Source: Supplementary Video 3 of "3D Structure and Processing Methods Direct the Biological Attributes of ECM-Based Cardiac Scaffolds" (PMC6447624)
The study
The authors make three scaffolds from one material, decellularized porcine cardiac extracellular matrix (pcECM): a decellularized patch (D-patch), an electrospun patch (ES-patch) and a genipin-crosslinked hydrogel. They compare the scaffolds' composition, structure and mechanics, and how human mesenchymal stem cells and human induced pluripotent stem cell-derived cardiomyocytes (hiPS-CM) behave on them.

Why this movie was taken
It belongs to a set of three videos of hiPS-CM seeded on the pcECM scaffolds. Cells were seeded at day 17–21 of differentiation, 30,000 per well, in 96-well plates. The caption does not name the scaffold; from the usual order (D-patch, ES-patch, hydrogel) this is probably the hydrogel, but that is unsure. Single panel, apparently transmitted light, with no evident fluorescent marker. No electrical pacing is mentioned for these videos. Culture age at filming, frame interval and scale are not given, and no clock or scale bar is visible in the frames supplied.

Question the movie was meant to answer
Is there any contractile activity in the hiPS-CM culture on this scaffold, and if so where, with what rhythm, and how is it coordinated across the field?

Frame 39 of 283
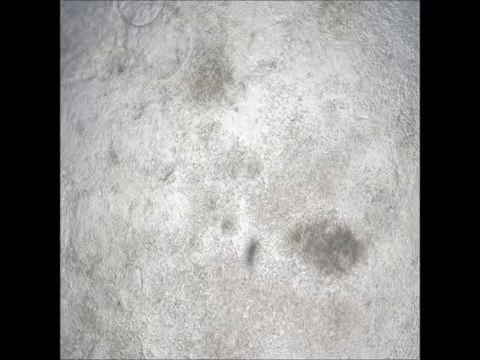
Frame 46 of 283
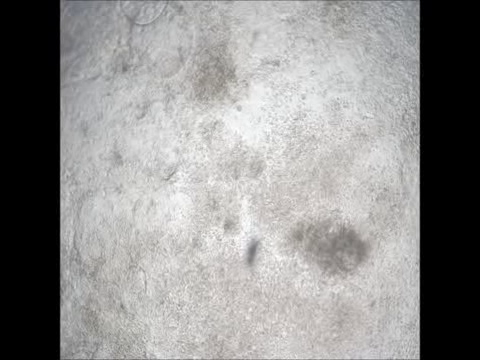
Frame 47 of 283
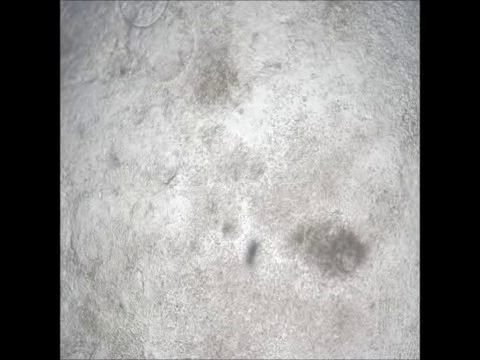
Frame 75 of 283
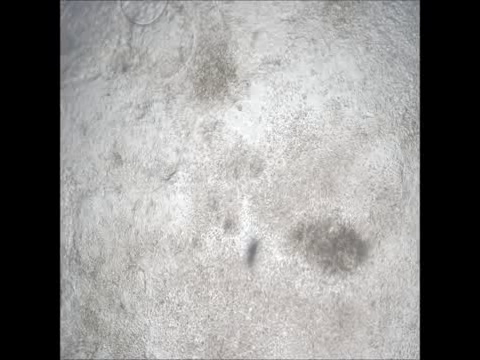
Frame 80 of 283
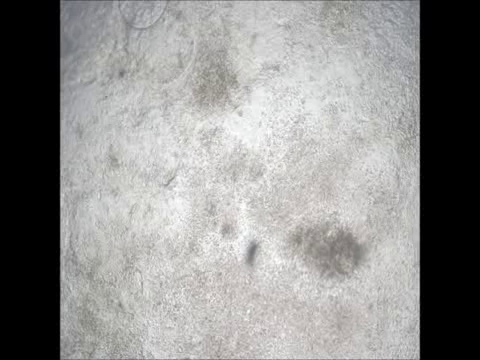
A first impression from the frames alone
Each beat runs round a loop: the layer returns by a different route from the one it was pulled along, and the bottom lets go first. Seen: in the beats with enough new pictures (39-53, 68-74, 119-126, 259-272), the layer is first pulled toward the upper edge. It then swings toward the bright gap while matrix near the bottom is already sliding back, and only then does the upper cluster recoil. A single uniform contractile source on an elastic support should retrace its path. The repeated loop therefore needs either regional differences in contraction and relaxation timing or a time-dependent matrix. Inference: early-relaxing cells are stretched by neighbours that still hold tension. Viscoelastic or poroelastic rebound of the matrix is the main alternative. The notes describe this motion, but its cause is unresolved.

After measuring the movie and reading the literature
Neighbouring heart-cell regions let go at different times
In one movie of beating human stem-cell-derived heart cells, all five beats with enough pictures move the layer out by one route and back by another, and a lower-right region is already stretched while an upper cluster is still strongly shortened.

What causes the loop is untested: there is no calcium or voltage recording, no passive scaffold and no full-rate recording. The motion itself is secure, in one field of one culture.

Human stem-cell-derived heart cells on a cardiac-matrix scaffold share one rhythm in this movie, but the layer does not retrace its path. In 5 of 5 beats with pictures on both legs, 99-100% of 99 tracked patches turned in the same sense, enclosing 4-7 square pixels against about 0.002 at rest. In 3 of 3 beats with regional rows printed, the bottom slid back while the upper cluster still moved out. Two further beats show one leg only.

Local strain shows where. In 5 of 5 beats the lower right goes from 1.9-3.1% shortened to 1.7-2.9% stretched while the upper cluster is still 4.5-6.6% shortened. The sign change survives four region outlines, a larger window, four rest references, and use of codec refresh-position pictures alone. The fixed dark rod barely follows the layer (slopes about 0.1), so the camera is not the cause. The lower left is stretched throughout, so the first reader's "bottom lets go first" is right for displacement, but that part looks passive. The bottom right was shortened first in only 4 of 5 beats.

One pattern with a single time course explains 86-90% of each beat and two explain about 99%; patterns from one beat fit the other four. I infer regional differences in contraction timing, about 70%. If this is the hydrogel, its measured loss would by my estimate allow a path axis ratio near 0.11, against 0.31-0.37 measured. A patchy, slipping or poroelastic support stays possible, and neighbours could squeeze and then stretch a silent lower right. Contraction onset is missed, so early onset, short contraction and conduction delay cannot be told apart. A late pull from outside the field is only suggested, since local shortening of 2-3.5% persists in some late pictures.

The paper reports spontaneous, synchronized beating. Figure 7, the only figure of this experiment, plots no motion; Figures 1, 4 and 5 were also opened, and no supplementary document is listed. The nearest paper, PMC7511828, already describes contraction and relaxation starting in different places and suggests passive stretch of the centre. What remains new is the tracked loop and the local reversal on this scaffold. Another study could not detect mechanical dyssynchrony in its tissue. Neither other movie repeats it securely: movie 2 is too weak and movie 1 cannot be tracked.

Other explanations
1. Passive viscoelastic, patchy, slipping or poroelastic support with synchronous cells (about 0.2). For: soft, lossy hydrogel, G' about 25 and G'' about 5-6 Pa read from Fig. 5a. Against: loss tangent about 0.22 means at most about 12 degrees of lag, giving a path axis ratio of about 0.11; measured 0.31-0.37. That bound is my estimate: it assumes this is the hydrogel, linear behaviour near 1 Hz and even playback. No passive control; not excluded.
2. Out-of-plane motion or focus change as main cause (about 0.05). Sharpness does change (3.2-3.7) and is often lower in beats, but the strain is patchy with opposite signs in adjacent regions.
3. Inertial wobble (about 0.03). Return is monotonic with no clear overshoot, but the pictures are sparse.
4. Camera or codec (below 0.02). Weak coupling of the rod; reversal present in refresh-position pictures alone.
5. Conduction delay alone: a form of the leading explanation; cannot be separated because onset is missed.

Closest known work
NEAREST: PMC7511828 (passages opened). hiPSC-CM sheets: one spreading excitation, contraction from several sites, relaxation starting at the centre, with the suggestion that the centre may be passively stretched. Same: contraction and relaxation are spatially mismatched. Differs: sheet on an electrode array, motion speeds. Left as new: tracked loops and a local shortening-to-stretch reversal on a cardiac-matrix scaffold, in one field.
PMC6895104 (passages opened): strain and timing between several contraction origins; no loop in passages read.
PMC13492994 (passages opened): strain-peak asynchrony in 670 hiPSC-CM microbundles; no loop in passages read.
PMC8828044 (passages opened): asymmetrically paced tissue; could not detect mechanical dyssynchrony. This goes against the effect being general.
PMC10643565 (passages opened): cluster contractility in hydrogel; no loop in passages read.

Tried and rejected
- Whole-field translation as the whole story: rejected, local strain changes sign. 
- One pattern with one time course: rejected. 
- Camera motion, unrefreshed blocks, repeats, choice of reference, window or outline: rejected as causes. 
- My earlier statement that nothing is appreciably shortened late in a beat: withdrawn, local values reach -2.0% at 47 and -3.5% at 267. 
- Whole bottom as early-relaxing contractile tissue: not supported at lower left. 
- Movies 1 and 2 as replicates: failed or too weak. 
- Not run: calcium or voltage, passive scaffold, timing in milliseconds.

